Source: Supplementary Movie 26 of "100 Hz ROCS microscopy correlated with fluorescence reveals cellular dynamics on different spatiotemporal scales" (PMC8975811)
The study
The authors develop ROCS microscopy, a label-free method that images laser light scattered by living cells while the beam direction rotates, combine it with fluorescence, and test it on several cell systems.

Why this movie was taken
It belongs to the part on LecA, a lectin from the bacterium Pseudomonas aeruginosa that binds the host glycosphingolipid Gb3. A live human H1299 lung carcinoma cell was given Cy5-labelled LecA (5 µg/ml in the methods), apparently about 20 min before filming. Single overlay panel: gray is TIR-ROCS (10 ms integration, recorded at 100 Hz), showing light-scattering structures near the coverslip, with no specific label; orange is TIR fluorescence of LecA clusters (50 ms exposure, 2 Hz), so orange is updated less often than the ROCS recording. Illumination reaches roughly 0.2–0.3 µm into the cell. The printed clock runs from 0.00 to 39.75 s over 160 frames, about 0.25 s per frame, so not every 100 Hz image seems to be shown. Scale bar 5 µm.

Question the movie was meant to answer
How do the LecA clusters and the cell periphery behave over time, and is there any relation between the two?

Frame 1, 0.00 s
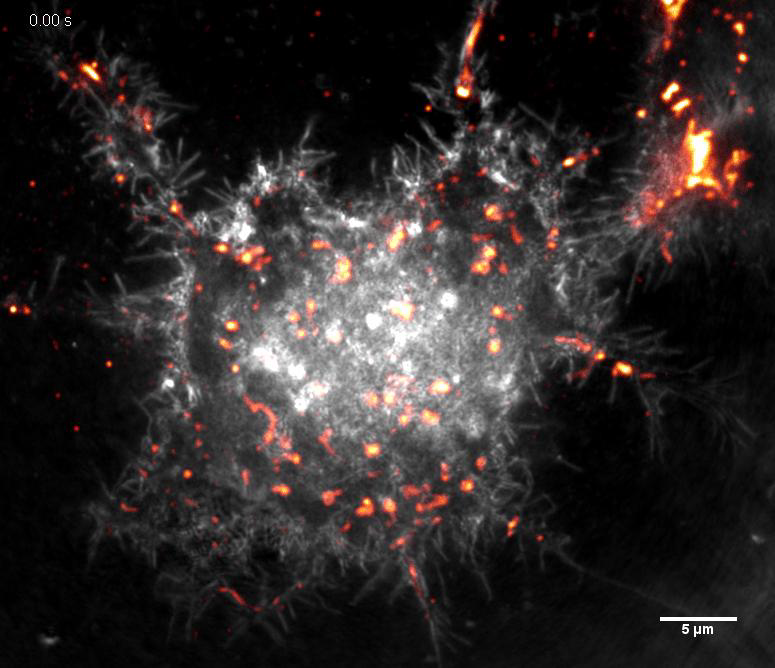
This H1299 lung carcinoma cell is spread on glass, and its lower membrane carries Gb3, the glycosphingolipid that LecA binds. LecA is a tetramer with several galactose-binding sites, so it can crosslink Gb3 into patches; in other work such clustering bends membrane inward and helps *Pseudomonas* enter host cells. The cell edge is normally remodelled by actin, which polymerises to push out thin protrusions while retrograde flow and myosin pull material back. The movie asks whether LecA clusters move independently or are carried by this restless periphery.

About 20 minutes after LecA was added, the lectin is already concentrated into discrete clusters rather than spread as an even coat. Many are compact spots beneath the cell body, but some are elongated, including a curved, worm-like one several micrometres long; these could be membrane tubules, lectin lining a thin protrusion or fold, or chains of merged clusters. LecA also lies along several peripheral extensions, and a neighbouring cell is heavily labelled. Fine, filopodia-like processes, some possibly retraction fibres, fringe most of the cell, whereas the strongly scattering centre probably contains organelles and vesicles close to the glass. One frame cannot separate surface clusters from internalised ones, nor show which move.

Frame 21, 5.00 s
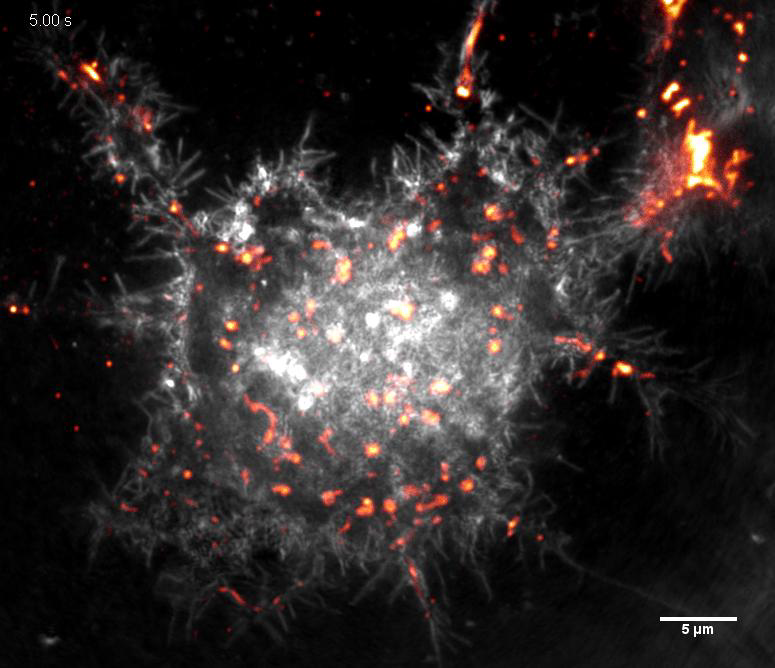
Most LecA clusters stay fixed over these 5 s while other material moves past them. The spots beneath the cell body hold their spacing, and the curved, worm-like cluster keeps its shape. That makes a freely waving tubule less likely and suggests lectin held on a restrained membrane structure, probably by crosslinked Gb3, the underlying cortex or adhesion to the glass. On the side of the cell body away from the neighbour, a small scattering body leaves one LecA cluster and reaches the next, about 1.3 µm away, within roughly 4 s. This is probably a vesicle, and about 0.3 µm/s would suit a motor; neither LecA cluster follows it. In the cell centre, a loose group of scattering bodies becomes a more continuous chain, although height changes can also alter scattering.

One LecA deposit does redistribute. On a process reaching toward the neighbouring cell, the brightest spot dims between 3.0 and 4.5 s as lectin about 1 µm further out brightens. LecA may have moved outward, or the process may have tilted. Retrograde flow, 1–5 µm/min along actin protrusions in other cells (PMC2518865), would run the other way. LecA is refreshed only about every 1.5 s, so briefer movements would be missed. Other processes only bend slightly.

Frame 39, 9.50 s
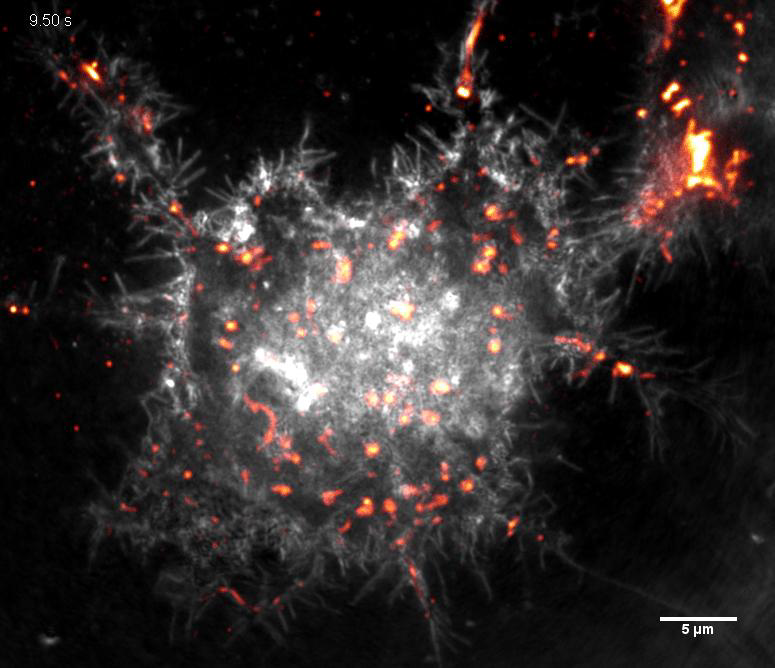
Most LecA clusters remain anchored while scattering bodies inside the cell continue to shift. By about 9 s, half of the LecA spots have moved less than about 0.03 µm. Retrograde flow at 1–5 µm/min (PMC2518865) would have carried them about 0.15–0.75 µm, so it is not moving most of them. The worm-like cluster also keeps its curve, which further supports a restrained structure. The exception is the process reaching toward the neighbouring cell: its original bright spot keeps fading and the lectin about 1 µm further out keeps strengthening, until by 9.0 s two separate spots remain, the outer one brighter.

The scattering chain beside the worm-like cluster tightens from separate granules into a smoother, nearly continuous rod within the first few seconds, then largely holds that form. Vesicles may be packing together, or one elongated organelle may be settling nearer the glass; scattering alone cannot distinguish these. LecA does not follow this rearrangement, so the two appear uncoupled here. The small body that had travelled between two LecA clusters now stays against the second one. The peripheral processes bend slightly, without clear net extension or retraction.

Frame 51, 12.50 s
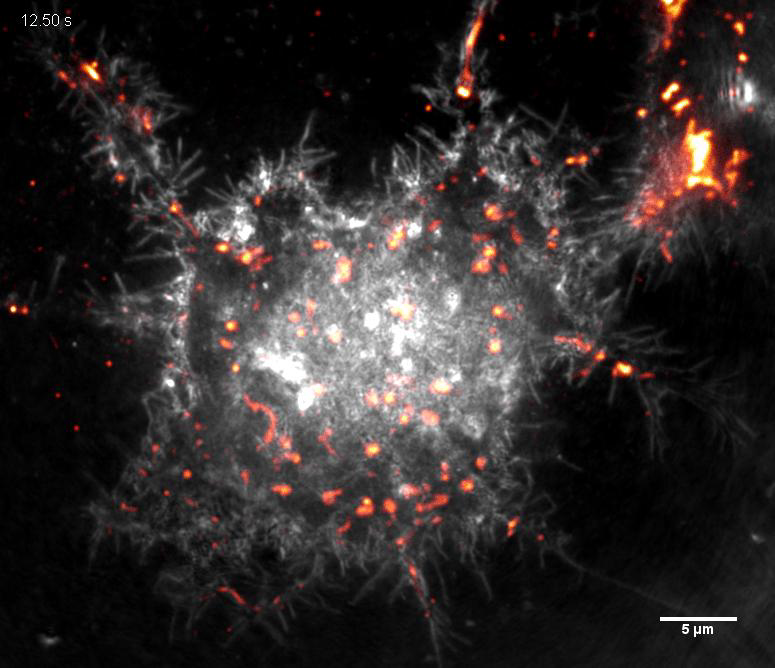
The cell's interior keeps reorganising while LecA beneath the body stays put. The rod-like scattering body beside the worm-like cluster loosens over these 3 s: one end now sits apart as a rounded spot, and the rest is a broader, irregular clump. This favours a group of separate vesicles or organelles jostling together over one rigid organelle, although an elongated organelle tilting out of the thin illuminated layer could look similar.

The adjacent worm-like LecA cluster does not follow, and the clusters beneath the body hold position, so the uncoupling persists. The two LecA spots on the process toward the neighbour now also keep their places. The peripheral processes, including those spanning the gap to the neighbouring cell, show only slight bending.

In the neighbour, a site that had scattered only weakly brightens more than twofold between 12.0 and 12.5 s, without a matching change in LecA. An organelle there may have dropped toward the lower membrane, or a particle may have arrived from outside; the stripes around it are probably interference, not cell structure.

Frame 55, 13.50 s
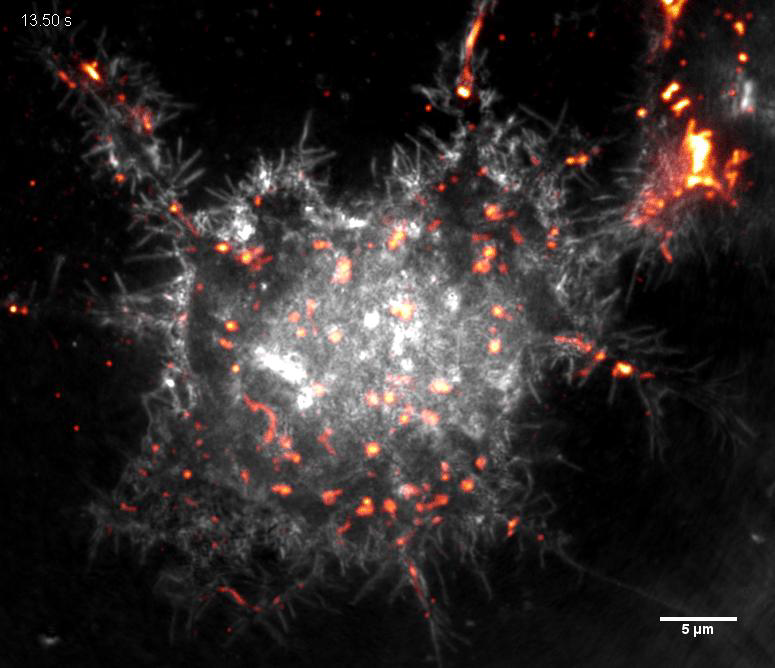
The organelle-rich interior keeps shifting on a sub-second scale, while LecA stays locked in place. Over this second the loosened scattering clump beside the worm-like cluster draws back into a narrower, straighter rod, and the rounded spot at its end becomes dimmer and more granular. Tightening, loosening and tightening again suggests reversible jostling or small changes in height rather than directed transport, though neither a vesicle group nor a tilting elongated organelle is ruled out. On the opposite side of the cell centre, a diffuse patch brightens from about 13.0 s as a nearby rounded body fades, probably as material moves into and out of the thin illuminated layer.

The LecA clusters near both sites keep their shape and position, so local organelle motion still does not drag them. The peripheral processes show no clear extension or retraction.

In the neighbour, the new scatterer persists but is already weaker and narrower, as expected if it is shifting in height or leaving the surface layer.

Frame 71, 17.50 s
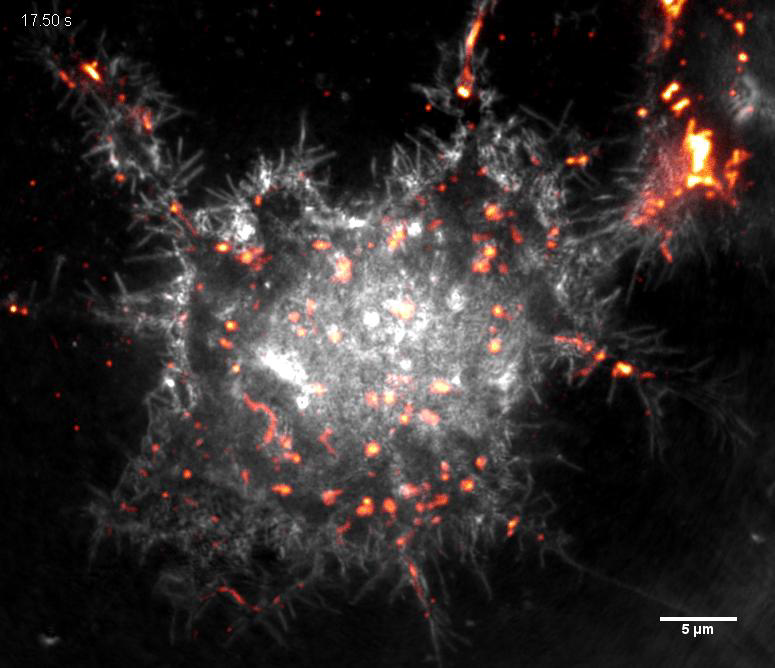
Organelles keep moving through the layer next to the glass, and one beside LecA changes form without disturbing it. Next to an elongated LecA cluster near the margin of the cell body, a scattering body that has been there since the start is loose and granular until about 16 s, then fills into a compact, bright spot by about 17.3 s. A smaller body on the far side alternates between a spot and a ring. These are probably vesicles or other organelles bobbing in height; the lectin neither shifts nor changes shape, so closeness alone does not show uptake or docking.

In the peripheral sheet on the side away from the neighbour, one small LecA spot does change: it brightens by about 70% between 13.5 and 16.5 s. More lectin may be gathering there, or the membrane may have moved nearer the glass.

In the cell centre, the bright column below the central LecA cluster holds until about 16 s and then fades to a diffuse patch, as its material disperses or rises. The rod-like body beside the worm-like cluster keeps alternating between granular and smooth within one outline, more like local jostling than directed transport.

Other LecA stays put, and the processes mostly flex. The neighbour's scatterer has become weaker and ring-like, as expected if it is changing height.

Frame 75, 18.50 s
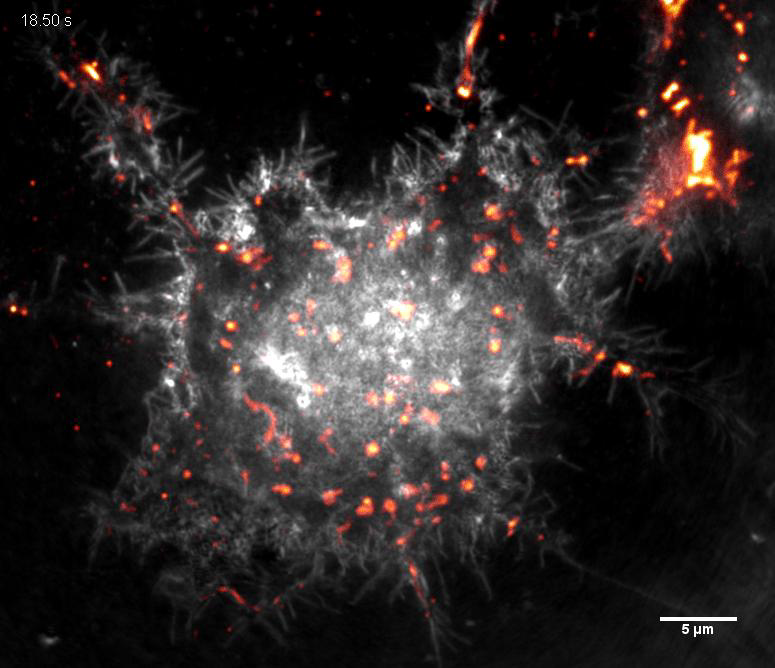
Organelles near the glass keep fluctuating in place, and LecA still does not respond. Over this second the rod-like body beside the worm-like cluster loosens again: its smooth, filled shape breaks into granules, mainly toward the end nearest the ring-like spot, while its position barely changes. Its repeated return to a granular state fits a packed group of vesicles better than one rigid organelle, although tilting or small height changes could still produce it.

In the cell centre, the compact round body beside the central LecA cluster becomes more irregular, and a smaller spot below it changes from filled to ring-like. Neither travels far, so these are probably changes in height or local packing, with interference altering the apparent shape, not fusion or directed transport.

The scatterer near the upper LecA cluster persists but looks less compact, so it is not clearly docked. LecA and the peripheral processes show no net movement, and the neighbour's scatterer blurs further.

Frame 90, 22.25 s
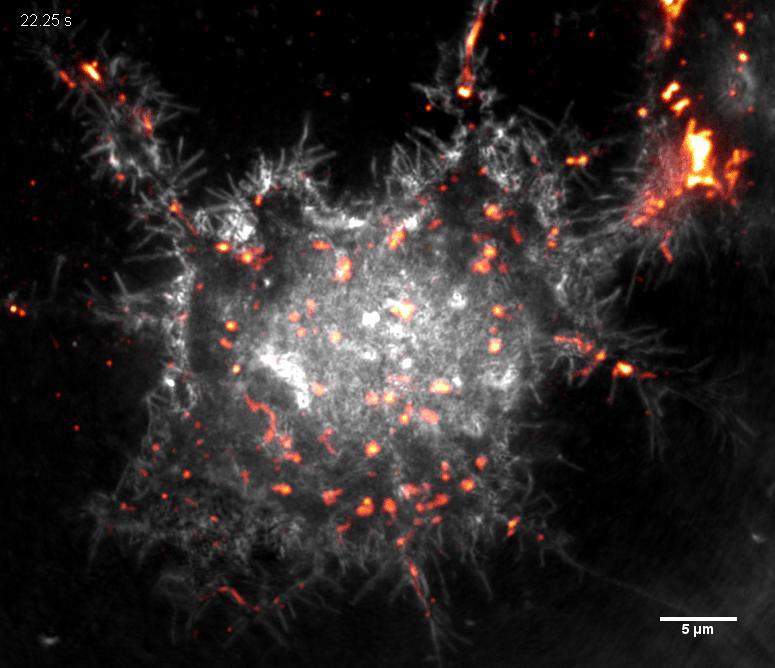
Organelles beside LecA keep regrouping, and one pair of LecA spots starts to draw together. Beyond the visible ends of the fine processes on the side opposite the extension with bright LecA, a dimmer spot swings round and toward a brighter, stationary one, their spacing falling from about 0.73 to 0.62 µm by 21 s. They may share a thin strand too faint to see.

Beside the elongated LecA cluster near the cell margin, the compact scattering body shifts about 0.4 µm toward the edge from about 19 s, while the smaller body on its far side loses contrast and is only a faint ring by 22 s. The first has probably moved sideways and the second risen out of the thin layer; the LecA between them follows neither.

The rod-like scattering body next to the worm-like cluster narrows by 19.75 s, then broadens and brightens until its end reaches the ring-like spot, and by 22.25 s the two form one nearly continuous, irregular band. This is probably vesicles or other organelles crowding together; interference between close neighbours can hide a gap, so fusion is not shown. The worm-like LecA cluster keeps its bends.

The neighbour's scatterer weakens to a faint ring, as expected if it rises. The fine processes mostly flex.

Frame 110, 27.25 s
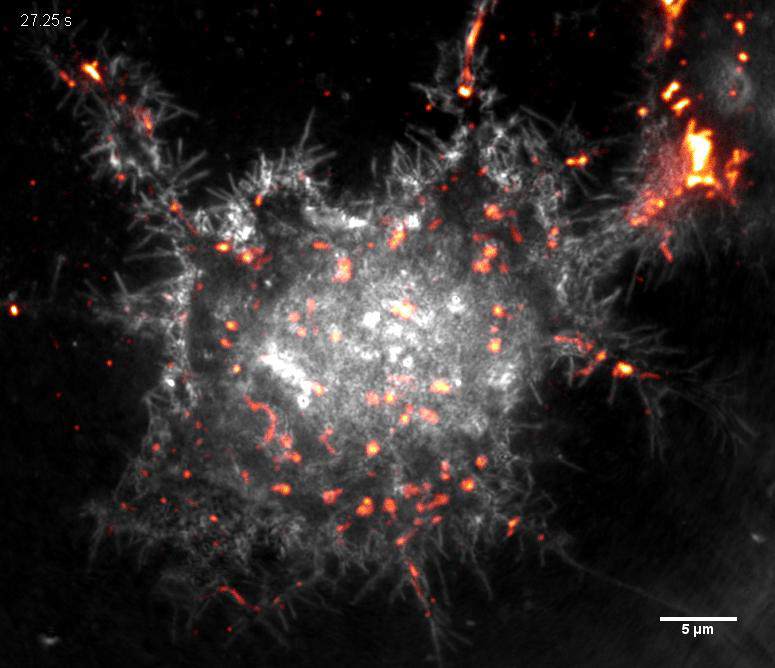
The LecA pair beyond the fine processes closes up, while lectin under the cell body stays anchored. The dimmer spot continues round the stationary bright one: their spacing falls to about 0.38 µm at 24.0 s and 0.25 µm at 27.0 s, when they touch as one elongated spot. Their combined signal does not drop, so neither has left the illuminated layer. A flexing, unseen strand or shared membrane could be drawing them together; the elongated outline means touching is shown, but fusion of two Gb3 patches is not.

In the peripheral sheet away from the neighbour, the small LecA spot that brightened earlier also starts to travel, moving about 0.2–0.3 µm between 25.5 and 27.0 s. Nearby lectin does not move with it, so this is local transport rather than flow of the whole sheet. A second spot near it has brightened in place since about 21 s. The worm-like cluster keeps its shape.

The organelle band beside the worm-like cluster separates again: the end spot becomes a distinct ring, and the rest narrows into a straight, bright rod. Their earlier joining was therefore probably reversible crowding, not fusion. The peripheral processes show only slight bending, so no clear edge movement accompanies these LecA changes.

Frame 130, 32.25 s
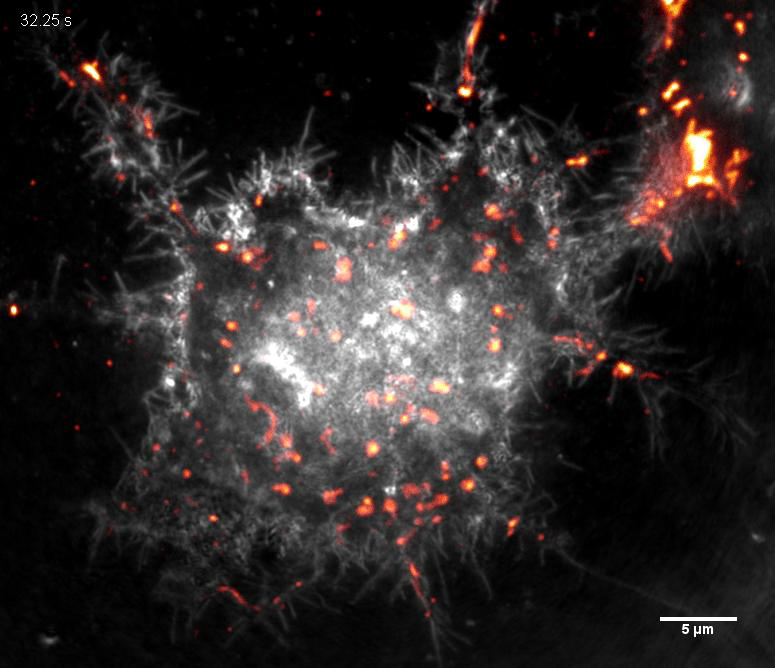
One small LecA spot disappears and one organelle moves sideways, while most LecA stays anchored. The LecA spot in the peripheral sheet away from the neighbour goes slightly further and then loses about 70% of its brightness between 28.5 and 30.0 s. Neighbouring spots do not fade with it, so general bleaching is not the cause. It has probably left the thin illuminated layer, as an internalised vesicle would, although release from the membrane is not excluded.

Among the LecA clusters on the same side of the cell body, the small scattering body that had rested against one cluster since about 6 s moves back about 0.9 µm and, by 29.75 s, condenses into a compact pair of bright points. It is probably a vesicle or other organelle that has settled nearer the membrane; neither neighbouring LecA cluster shifts.

Beside the worm-like cluster, the end ring gradually rejoins the rod, giving a broader, nearly continuous band by 32.25 s. This second joining supports reversible crowding. The LecA pair beyond the fine processes stays in contact, its long axis still turning slowly.

In the neighbour, the faint ring strengthens into a crescent, so that scatterer probably moves up and down. The peripheral processes flex without clear net extension or retraction.

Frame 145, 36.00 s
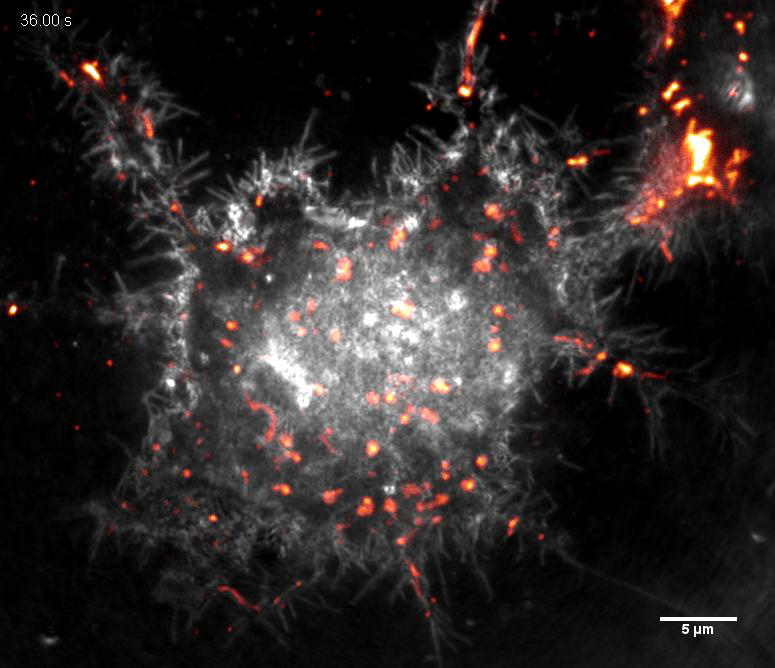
The LecA pair beyond the fine processes keeps turning as a unit, while most other LecA remains anchored. Its two parts stay in contact as one elongated spot, but the long axis swings by about 35° between 31.5 and 36.0 s, continuing in the same direction as before. A loose link that lets one patch roll around the other fits better than a single rigid, fully merged cluster; Brownian motion or a flexing strand could drive it, and the movie cannot tell which. The short, hooked LecA structure near the worm-like cluster keeps its bend, and the worm-like cluster keeps its arc, so lectin beneath the body is held more firmly.

Organelles continue to shift independently. The broad band beside the worm-like cluster narrows again toward a straight rod ending in a ring, and the diffuse patch on the opposite side of the cell centre fades after about 34.75 s, probably as material leaves the illuminated layer. The compact pair of scattering points between two LecA clusters stays where it settled. In the neighbour, the crescent becomes stronger again, as expected if its source moves closer to the glass.

The peripheral processes only flex, with no clear extension or retraction accompanying the LecA movement.

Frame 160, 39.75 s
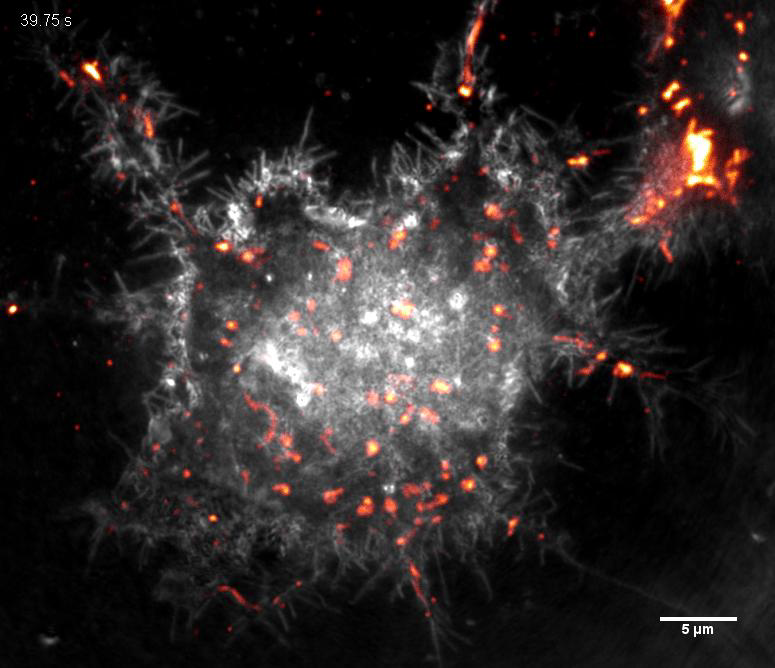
The cell ends the movie with most LecA where it began. The short, hooked structure near the worm-like cluster still has its bend; it has tightened only gradually and slightly since the start, as lectin on a tethered membrane fold or tubule might. The touching pair beyond the fine processes turns a little further, so it remains the most mobile LecA in view.

At the margin of the cell body facing the extension that carries a row of bright LecA spots, a diffuse scattering patch becomes a longer, streaky band by about 38 s and persists. Membrane or cortex has probably moved closer to the glass there, though organelles could also have entered the layer. Nearby LecA does not shift. The rod beside the worm-like cluster becomes patchier, leaving its end ring distinct, and the neighbour's crescent weakens, then partly recovers.

Over almost 40 s, half of the LecA spots have moved less than about 0.08 µm and most less than about 0.25 µm. Even 10–20 nm/s would have moved them about 0.4–0.8 µm, so sustained drift of most LecA is ruled out. The fine processes mainly flex, and no coupling between LecA and edge movement is visible; slower coupling remains possible.

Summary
LecA crosslinks the glycolipid Gb3 in the cell membrane. In this H1299 cell, seen about 20 min after lectin addition, LecA already forms compact and elongated clusters beneath the body and along the extensions. Most kept their positions from 0.00 to 39.75 s (half moved less than about 0.08 µm), probably restrained by Gb3 crosslinking, cortex or glass adhesion.

A few LecA structures did move. On a process toward the neighbour, one bright spot gave way to two, about 1 µm apart, between 3 and 9 s. Beyond the fine processes, a dimmer spot swung toward a brighter one, touched it by about 27 s and kept turning. A small spot in the peripheral sheet brightened until about 18 s, moved about 0.5 µm and faded by 30.0 s.

The interior was more restless. Scattering bodies beside the worm-like cluster alternated between a rod and loose granules (12.50, 18.50, 27.25 s), and one small body travelled 1.3 µm between two LecA clusters in the first 4 s. The peripheral processes flexed without clear net extension or retraction, although one margin gained streaky scattering late.

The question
The movie answers this partly. Most LecA clusters are nearly immobile and the periphery mainly flexes in place; comparing 0.00, 18.50 and 39.75 s shows both. LecA associates with the periphery in space, lying along several extensions, yet many fine processes carry no visible signal. I saw no edge movement that consistently preceded, followed or carried LecA. LecA was refreshed only about every 1.5 s, so fast coupling could be missed. Forty seconds without net protrusion or retraction, and no cell without LecA for comparison, cannot exclude slow coupling or an effect of LecA on edge dynamics.

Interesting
First, the LecA pair closes from about 0.87 µm at 0.00 s to 0.62 µm at 21 s and 0.25 µm at 27 s, turning through about 130° by the end without losing combined signal. I am sure of the approach and contact, unsure of fusion or of what links them. Two-colour LecA, a membrane dye and actin inhibition would test it.

Second, the small peripheral LecA spot brightens, moves and vanishes between 28.5 and 30.0 s, as internalisation would look. The authors title their close-up of this region as showing transport and endocytosis, without saying which clusters. I am sure it fades and unsure why. A membrane-impermeant quencher and an endocytosis marker would separate uptake from release.

Third, the scattering body that travels between two LecA clusters returns about 0.9 µm at 27–30 s, while both clusters stay still. It is probably a vesicle, but whether it visits LecA by chance is unknown. Vesicle and microtubule markers, and counts of such visits against random positions, would tell.

